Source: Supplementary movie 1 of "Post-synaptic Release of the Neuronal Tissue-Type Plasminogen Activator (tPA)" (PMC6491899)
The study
The authors tag tPA, a serine protease, and image it in cultured mouse cortical neurons to study how it is distributed and trafficked in axons and dendrites.

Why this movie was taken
It is a representative live recording of tPA-containing vesicles in a dendrite, with a companion movie of an axon. The match to the dendrite movie rests on the file number; no label in the frames confirms it. Neurons at 13 days in vitro were transfected with HaloTag-tPA-SEP under a CMV promoter. Red is the fluorescent HaloTag TMR ligand, which marks total tagged tPA; the pH-sensitive SEP (green) signal is not listed for this movie. Single panel, confocal, at 37°C. The printed clock (min:sec) runs from 00:00 to 05:00; with 389 frames, this is about 0.8 s per frame if evenly spaced. Scale bar 10 µm. The white arrow points towards the soma.

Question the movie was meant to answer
How do tPA-containing vesicles behave along this neurite over five minutes, including any movement and its direction relative to the soma?

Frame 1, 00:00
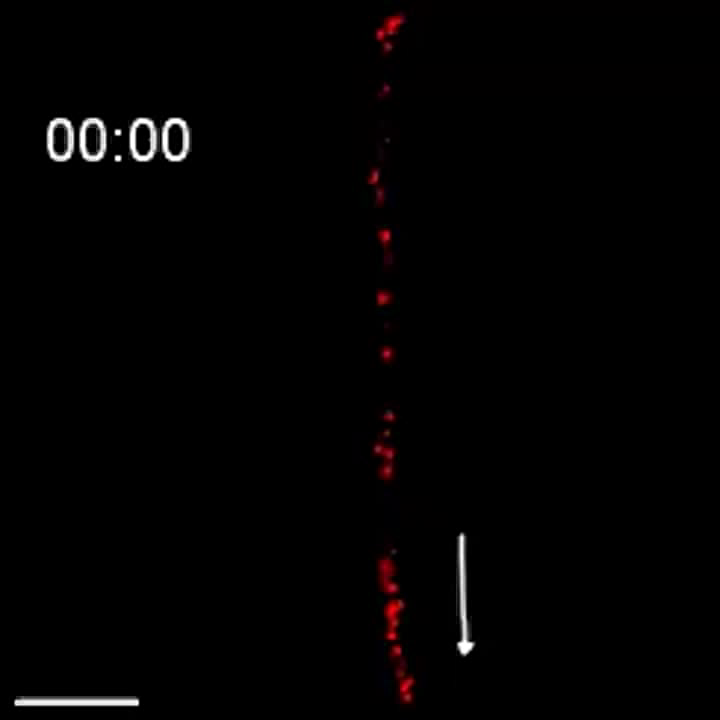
This neuron packages tagged tPA, a secreted serine protease, into membrane-bound carriers and distributes them along a neurite, probably a dendrite. Secretory proteins like tPA normally enter the ER, pass through the Golgi and leave in vesicles that kinesins and dynein haul along microtubules; in hippocampal neurons, tagged tPA enters large dense-core vesicles that reach dendrites and sit immobile in spines, releasing only part of their tPA over a long period [PMC2838897]. Dendritic microtubules point both ways, about half with minus ends out [PMC5746200], so either motor family could drive travel in either direction, whereas in an axon direction would largely identify the motor. The recording asks which carriers move, which stay parked, and whether movers head toward the soma or away.

At the start, the HaloTag ligand marks tPA as discrete puncta strung along roughly 55 µm of neurite, with little diffuse signal between them, as expected for cargo enclosed in organelles. The carriers crowd together in the stretch nearest the soma, at the distal end of the imaged segment and in a smaller group midway, while puncta in the distal half sit mostly singly, several micrometres apart. Their unequal brightness probably reflects different tPA loads or unresolved groups. The ligand reports total tPA, so some puncta could be endosomes or lysosomes, and CMV-driven expression may inflate their number. One frame cannot separate parked from travelling vesicles.

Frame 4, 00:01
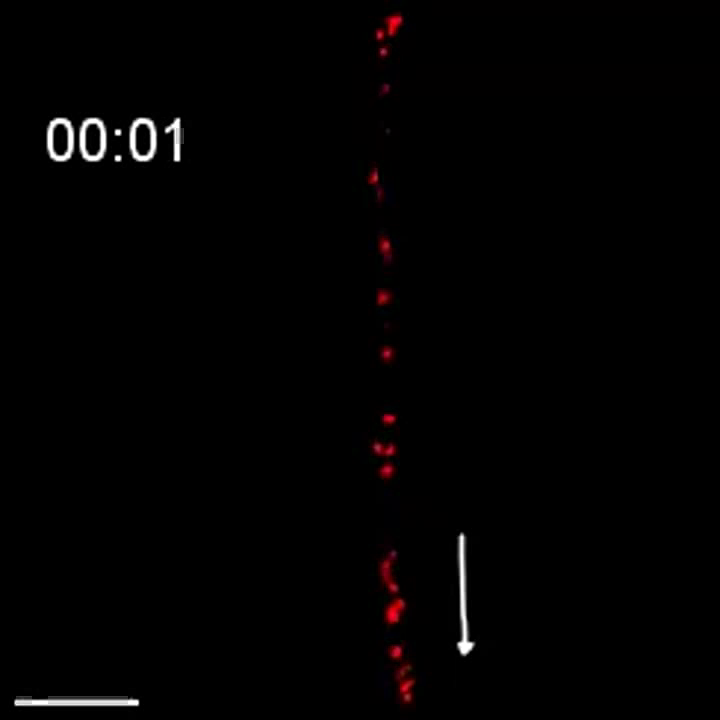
The neurite is already sorting its tPA carriers into movers and parked vesicles. One bright punctum in the distal half advances about 0.8 µm toward the soma in small, same-direction steps, closing on a faint, stationary neighbour. Its rate, roughly 0.4-0.6 µm/s given the coarse clock, and its directedness suggest motor hauling rather than diffusion. Two bright puncta just somaward of it hold position, so the whole neurite is not drifting. They are probably tethered or between runs.

Closer to the soma, a small carrier seems to leave the bright cluster and join its somaward neighbour about 1 µm away within one frame, opening a gap. In the middle group, a faint punctum disappears as the punctum distal to it brightens, which could be a short run away from the soma or a focus change. Overlap here need not mean fusion. The clear mover runs retrograde, but mixed dendritic microtubule polarity would let dynein or a kinesin drive it.

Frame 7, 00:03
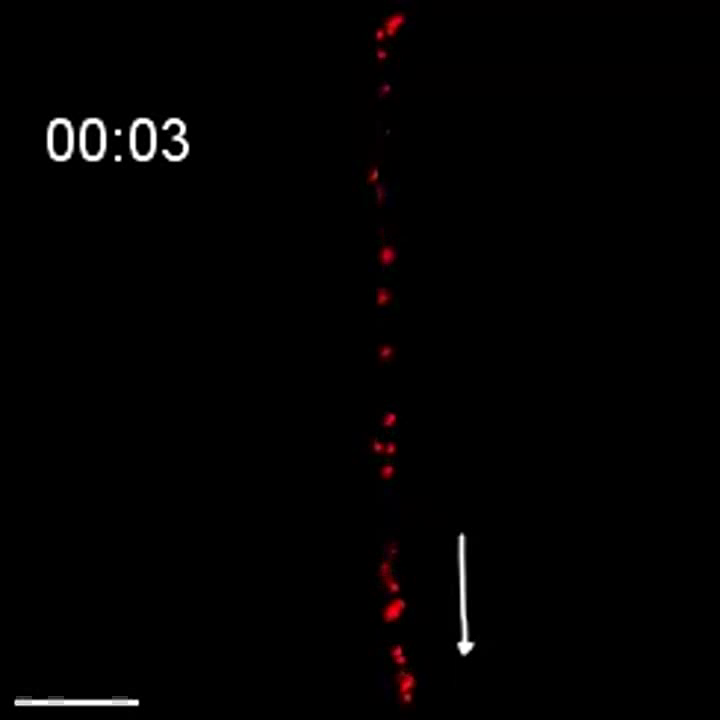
The leading tPA carrier in the distal half is still working its way toward the soma, but in a stop-and-go run. It pauses for about a frame, then advances roughly 0.8 µm over the next two and covers its faint neighbour, leaving one rounder, brighter punctum. They may be overlapping or docked, since fusion cannot be told from close apposition here. A very faint signal appears behind it, perhaps a second carrier. The bright puncta just somaward stay put, so parked and hauled vesicles still coexist.

In the middle group, a small punctum briefly separates about 1 µm somaward from its bright partner and is gone by the next frame, probably having rejoined it or one of the pair beyond. This favours the earlier reading of short shuttling, though focus remains possible. Near the soma, a small punctum now sits beside an isolated one as the adjacent cluster tightens, consistent with a submicrometre move in either direction. Such brief excursions could come from opposing motors or tethered wobble.

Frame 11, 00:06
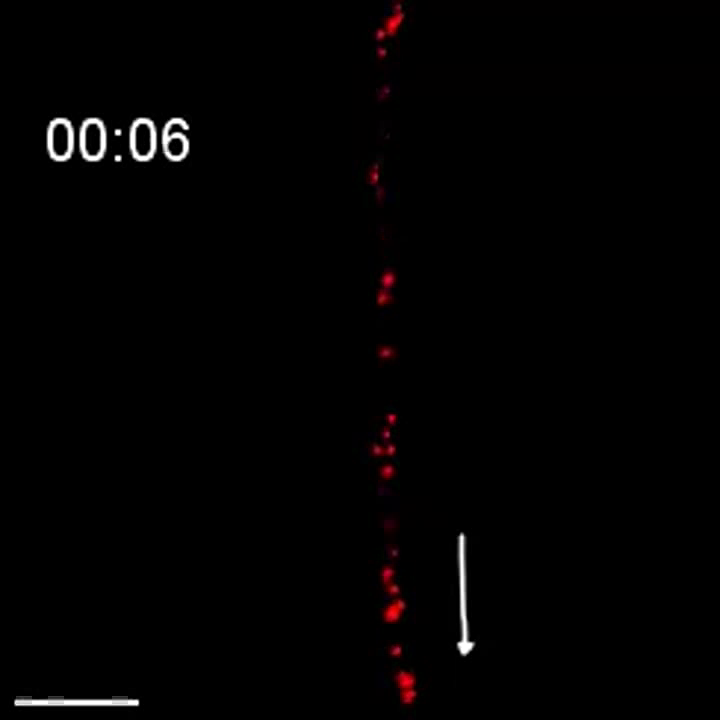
The tPA carrier in the distal half has resumed a sustained haul toward the soma, covering about 1.9 µm in 3 s without a visible pause (roughly 0.6 µm/s, with the last step fastest). A parked neighbour ahead stays put as the gap shrinks to under 1.5 µm, so a motor on a microtubule is the likely driver. No faint punctum is left where the two carriers merged, which favours joint travel or fusion over a simple pass, though a dim vesicle could be missed.

Nearer the soma, the small punctum beside the isolated one travels over 1 µm somaward and joins the next cluster, resolving its earlier ambiguous move. In the middle group, a small carrier again separates about 1.3 µm somaward from its partner, which shrinks; this recurrence supports local shuttling. At the distal edge, a new punctum appears, probably arriving from farther out. The clear movements so far favour the soma, but this is a very short sample.

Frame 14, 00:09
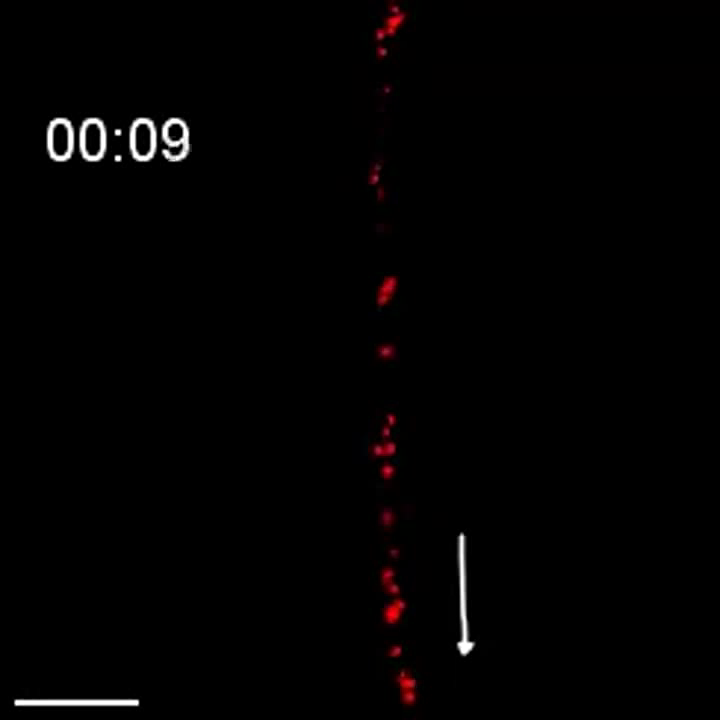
The leading tPA carrier has ended its run by meeting the next parked vesicle. It closes the remaining gap within about a second, and the pair becomes one elongated body that stays put through 00:09 and never moves beyond the parked vesicle's position. Its shape keeps changing while its length still fits two vesicles, so close apposition is likelier than fusion. The stop could reflect motor detachment, shared tethering or crowding; these frames cannot separate them. A run that stops beside a stationary vesicle suggests such sites may capture passing carriers, though one encounter is weak evidence.

In the middle group, the small carrier that separated now stays apart for the whole interval, so its latest move is not a brief shuttle like the earlier one. Farther toward the soma, a faint punctum brightens and shifts roughly 0.5 µm away from the soma, either a short outward step or a focus change. The cluster nearest the soma rearranges by less than a micrometre without a clear departure, and most other carriers remain parked.

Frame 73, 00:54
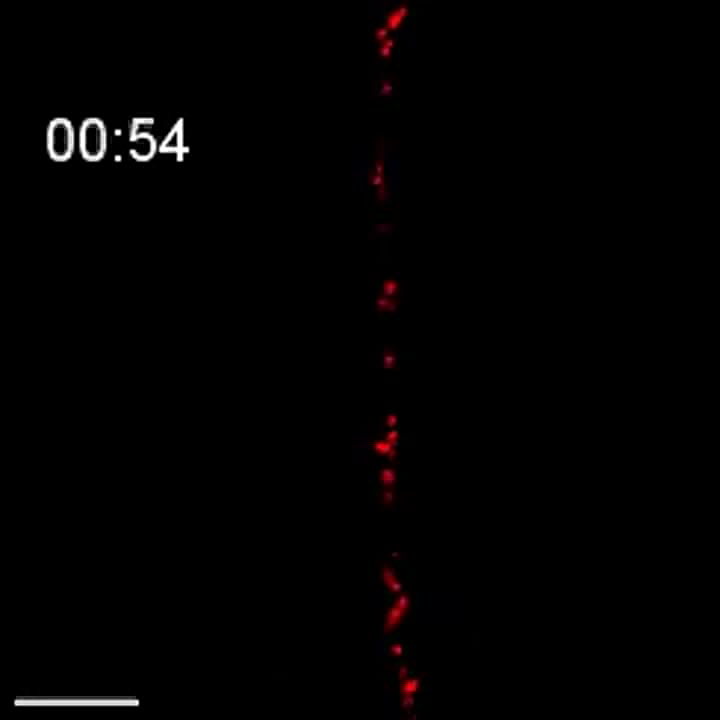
The neurite hauls tPA carriers in both directions over these 45 s while most others stay parked. The faint carrier that lay somaward of the middle group at 00:09 keeps heading away from the soma and joins that group by 00:17, almost 4 µm from where it first brightened, creeping at first and fastest at the end. From 00:32 to 00:39 another leaves the bright cluster near the soma and travels about 3.6 µm outward, then fades among that cluster's outer members. At 00:42-00:44 a carrier leaves the middle group toward the soma and parks about 2.5 µm away. The lone punctum there at 00:54, which wavers by less than a micrometre, is therefore probably a new occupant and not the earlier one. Fainter signals shuttle about 4 µm out and later back in the distal half.

The distal-half pair formed by the first travelling carrier stays in place. It resolves briefly into two puncta around 00:30 and again by 00:54, about 1.4 µm apart, which favours close apposition over complete fusion. Neither member resumes a run, as shared tethering would predict. The isolated punctum somaward of it shifts about half a micrometre toward the soma. Even the outward runs are slow on average, 0.3-0.5 µm/s, consistent with motor hauling broken by pauses.

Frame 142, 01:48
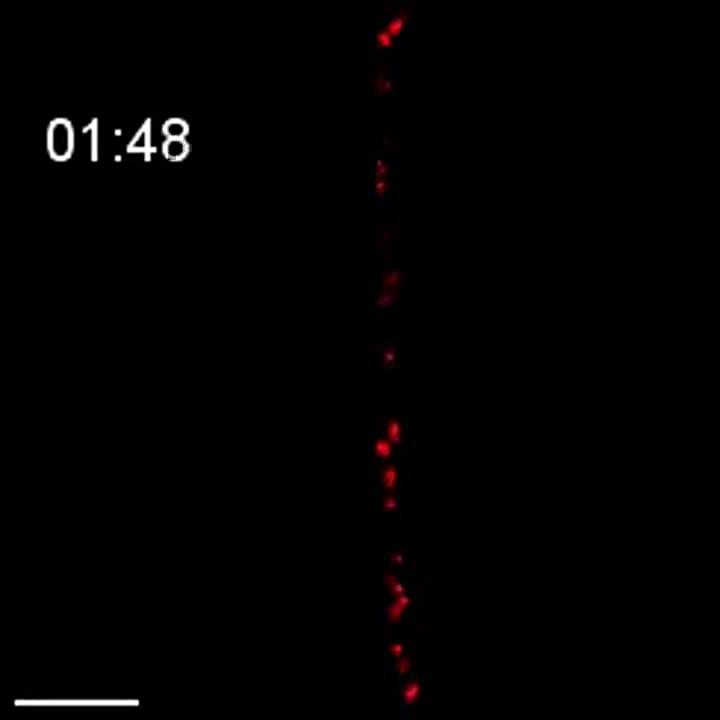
The neurite makes its longest somaward haul so far, moving a tPA carrier about 13 µm in 16 s. It leaves the somaward side of the distal-edge group around 01:28, travels at roughly 0.9 µm/s past the isolated distal punctum, reaches the next group by 01:38 and emerges beyond it at 01:41. Its track slows inside the group but does not stop, so the same vesicle probably passed through, although a swap with a resident cannot be excluded. By 01:44 it is closing on the distal-half pair, where it can no longer be separated. That length and persistence point to microtubule motors.

A second carrier leaves the isolated distal site at about 01:37, leaving a dimmer punctum behind, and covers almost 9 µm to the next group by 01:46, at about 1 µm/s. It ends there, so the same occupied site passed one carrier and held another, weakening the idea that such sites always capture. The second sets out before the first reaches the group, so the first did not trigger it.

The middle group twice sends a carrier toward the soma. One separates by about 2.5-3 µm at 01:09-01:15, waits, drifts on and fades by 01:24. Another separates by almost 3 µm at 01:42-01:47, then slips back over half a micrometre. Most other sites remain occupied.

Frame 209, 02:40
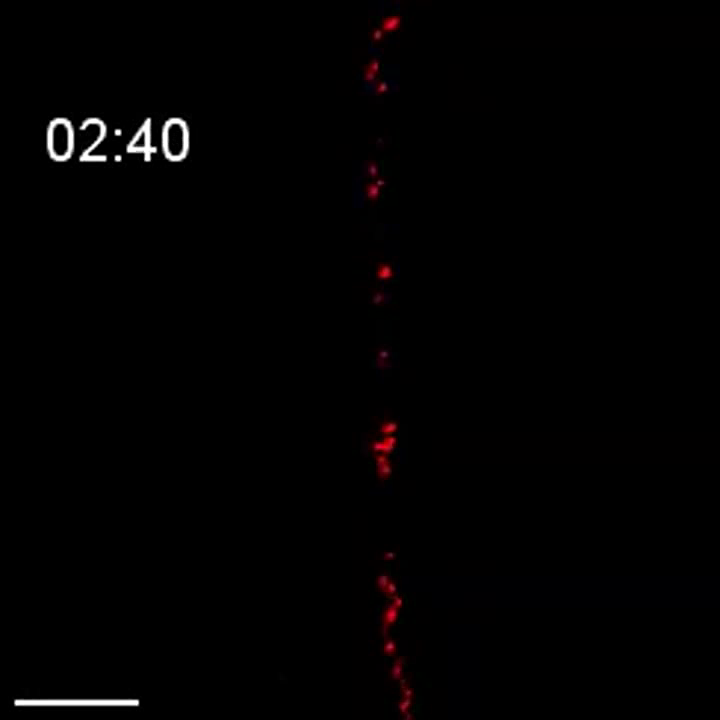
The neurite has turned to long outward hauls, the main transport of this interval. From 02:20 a bright tPA carrier leaves the distal side of the middle group, passes the lone punctum and reaches the distal-half pair by 02:29, almost 10 µm at about 1 µm/s. It crosses the pair by 02:31, so the bright signal switches to the distal site, and at 02:35 a small carrier lies almost 2 µm farther out before returning by 02:38. If this is one vesicle, its run totals over 13 µm and ends with a reversal. Earlier, a carrier travels about 5 µm outward from the next group to the isolated distal site at 01:52-01:57. From 02:16 another moves nearly 8 µm outward from just beyond the pair, passing that group before fading.

These runs overturn the early somaward bias. They cross or leave occupied sites as readily as they end there. Mixed microtubule polarity or opposing motors on one vesicle could explain the reversal; in vitro, vesicles carrying only dynein and a kinesin-3 run, pause and reverse without other regulators [PMC10662051].

The isolated distal site has gained carriers, as that arrival predicts. The middle group has contracted because its somaward member slipped back by about 02:06. At the distal edge a punctum slips out of view, away from the soma, and nearest the soma one bright punctum has given way to smaller ones.

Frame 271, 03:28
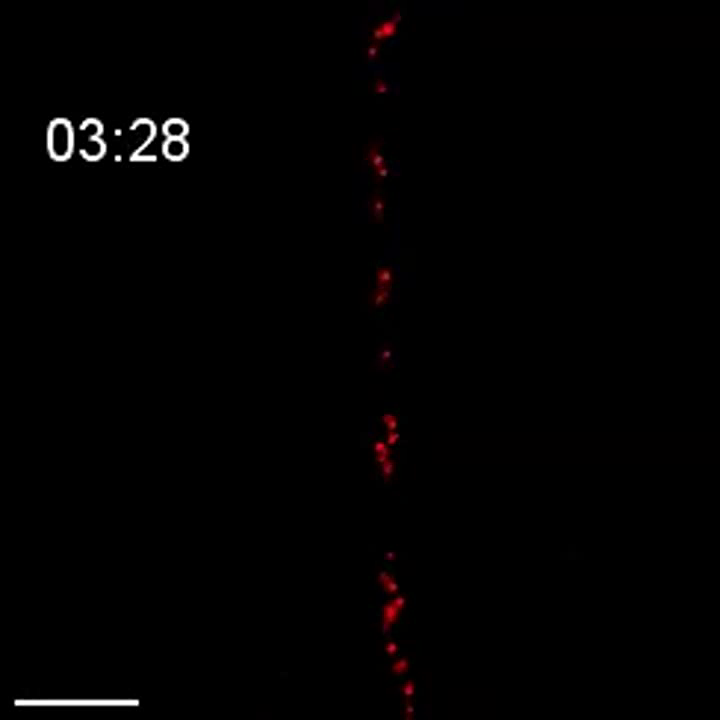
The neurite now reverses carriers along the same stretch. From 02:48 a bright tPA carrier leaves the next group beyond the distal-half pair and creeps about 4 µm toward the soma, stopping just short of the pair by 03:07. Two seconds later a carrier sets out from that spot in the opposite direction and covers over 4 µm in 5 s, almost 1 µm/s, back into the group it came from. A second punctum appears close behind it, so one may also have left the pair. At 03:14-03:20 the signal slips back over 1 µm. Then a bright carrier leaves a dimmer neighbour in this group and travels 5 µm outward in 7-8 s, slowing as it overlaps a faint resident and emerging just beyond it by 03:28. Slow approach, fast return and relaunch fit changing engagement of opposing motors, though reattachment to an oppositely oriented microtubule would look similar.

Outward traffic also comes from elsewhere. At 02:55-03:00 a carrier leaves the middle group and stops just short of the lone punctum, over 4 µm away. At 03:00 the bright punctum just beyond the isolated distal site stretches outward and is gone within a second, probably into the distal-edge group, leaving the isolated site dimmer. Around 03:22 a faint carrier follows over 1 µm toward that edge. The middle group otherwise keeps its place.

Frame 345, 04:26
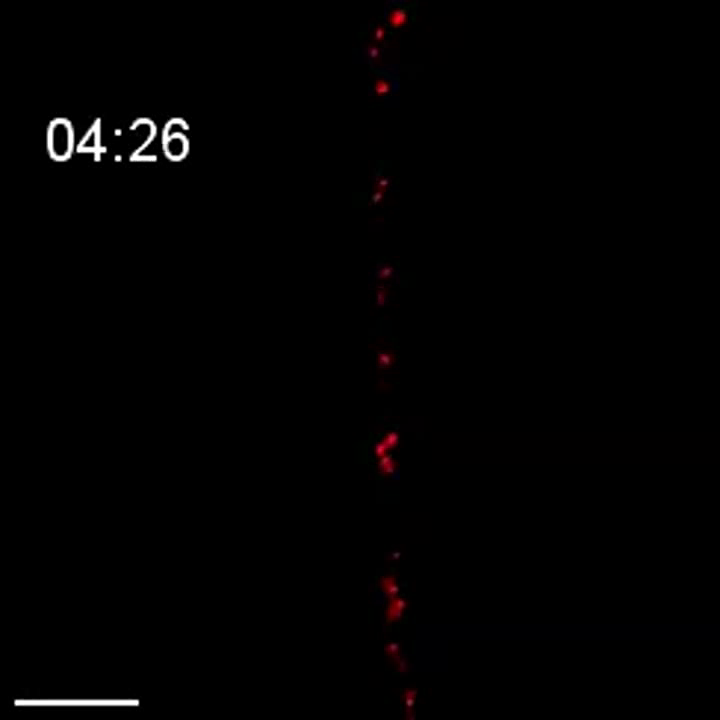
The neurite moves tPA carriers between neighbouring sites without emptying them. The carrier that last ran outward goes on until about 03:33, pauses for nearly 20 s a few micrometres short of the isolated distal site, wavering by about a micrometre, then advances in steps and reaches that site by 04:00. The site brightens and stays bright, so the transfer is visible and this occupied site does hold the carrier for now. Stop-and-go motion like this suits intermittent motor engagement or a loose tether.

At the distal edge, the bright carrier creeps nearly 2 µm away from the soma from 04:14 to 04:26, leaving a small punctum behind. At 0.1-0.2 µm/s and slowing, it is much slower than the motor-like runs, suggesting a tethered load, though neurite movement could contribute locally. In the next group somaward of the isolated site, one carrier moves about 1 µm toward the soma by 04:18, closing on another.

From just somaward of the distal-half pair, a faint carrier travels about 2 µm toward the soma at 04:19-04:22 and reaches the lone punctum, where a second faint signal then lies just beyond. It probably left the pair, which dims over the same seconds, but release or focus change could add to that dimming. The middle group has contracted from over 5 to under 4 µm.

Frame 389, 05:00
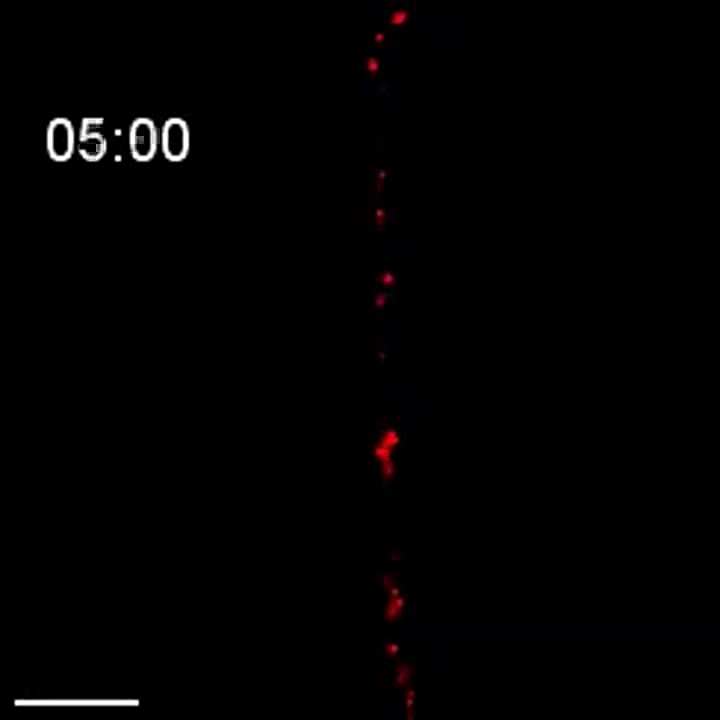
The neurite ends the recording with carriers that run out, turn and come back. The carrier at the isolated distal site leaves from about 04:33 and travels 6.7 µm toward the soma, reaching the next group by 04:46. It pauses for about two seconds, then the bright signal returns outward over 6.5 µm in 4 s, about 1.6 µm/s and the fastest haul seen, to the site it left. After a pause of several seconds it moves another 2.4 µm outward to overlap a faint resident near the distal edge. The matching brightness makes one vesicle likely.

Meanwhile, a carrier by the lone punctum, probably the one that arrived at 04:22, runs about 5 µm into the middle group at 04:30-04:36. At 04:46-04:50 a carrier leaves that group, goes nearly 4 µm outward, turns just short of the lone punctum and is back by 04:56. These out-and-back trips make occupied sites temporary stops and fit reversible tethering or switching between opposing motors, which in vitro needs no other regulator [PMC10662051].

Slower adjustments continue: the outer member of the distal-half pair creeps about 1 µm somaward in 10 s, and the next group outward has spread from about 1 to 3.3 µm. Mixed-polarity dendritic microtubules would permit all this, but neither motor nor neurite identity is proven.

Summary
The neuron encloses tagged tPA in vesicle-like carriers, keeps most near recurring sites and repeatedly hauls a few between them. From 00:01 to 00:09, one carrier ran toward the soma in bursts (about 0.6 µm/s by 00:06) and stopped beside a parked vesicle. The pair resolved into two again around 00:30 and by 00:54, which favours apposition over complete fusion. Shorter moves in both directions followed, some into and out of the middle group. At 01:28-01:44 a carrier ran about 13 µm somaward and probably passed through an occupied group, while a second covered almost 9 µm and ended there. Outward hauls then took over: at 02:20-02:35 a carrier left the middle group, crossed the distal-half pair and covered over 13 µm in all. From 02:48 carriers turned back along their paths, and between 03:09 and 04:00 outward runs, slips and pauses carried tPA from the pair's neighbourhood to the isolated distal site. In the last half-minute, one carrier ran 6.7 µm somaward and returned at about 1.6 µm/s, while another left the middle group and came back. Runs near 0.5-1.6 µm/s fit microtubule motors, probably kinesins and dynein. By 05:00 the main groups remained, with altered spacing and exchanged members.

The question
The movie answers this well for movement and direction. tPA carriers show three behaviours: most stay local, some shuttle over a micrometre or two, and a few make directed runs. Along the neurite I could follow about 21 runs of 3 µm or more, roughly 12 outward and 9 somaward, up to about 13 µm in each direction. That is bidirectional traffic with no convincing net direction; the balance changes with time, somaward around 01:28-01:46 and outward around 02:16-02:35. Several carriers pause or turn back. Crowding, focus changes and passage through groups make some identities uncertain, so these counts are not a mobile fraction. Nothing here identifies the motors or confirms that this is a dendrite.

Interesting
Parked sites persist although their membership changes. The isolated distal site received a carrier by 04:00, lost it at 04:33 and regained a bright one by 04:51; the next group passed one carrier and held another. These could be reversible docking sites, perhaps near synapses. In hippocampal neurons, tPA-containing dense-core vesicles in spines are immobile [PMC2838897]. I am confident about occupancy and exchange, less about docking; photoactivating single carriers alongside synaptic and actin markers would test it.

Carriers retrace their paths (03:07-03:14 and 04:33-04:56). Opposing motors on one vesicle can produce pauses and reversals without regulators [PMC10662051], but dendrites also hold oppositely oriented microtubules [PMC5746200], so changing track is an alternative. Confidence is moderate. EB3 comets would map polarity; acute kinesin or dynein inhibition would test which motors drive each leg.

The middle group ends brighter than it began, while total signal falls by about a third and the cluster nearest the soma roughly halves. Visible arrivals at 00:17 and 04:36 help explain the gain, but focus could contribute, and bleaching, release, degradation or exit toward the soma could explain the loss. Confidence is low. Fast z-stacks with simultaneous SEP and a lysosomal marker would help separate these, and raising calcium would test for release.

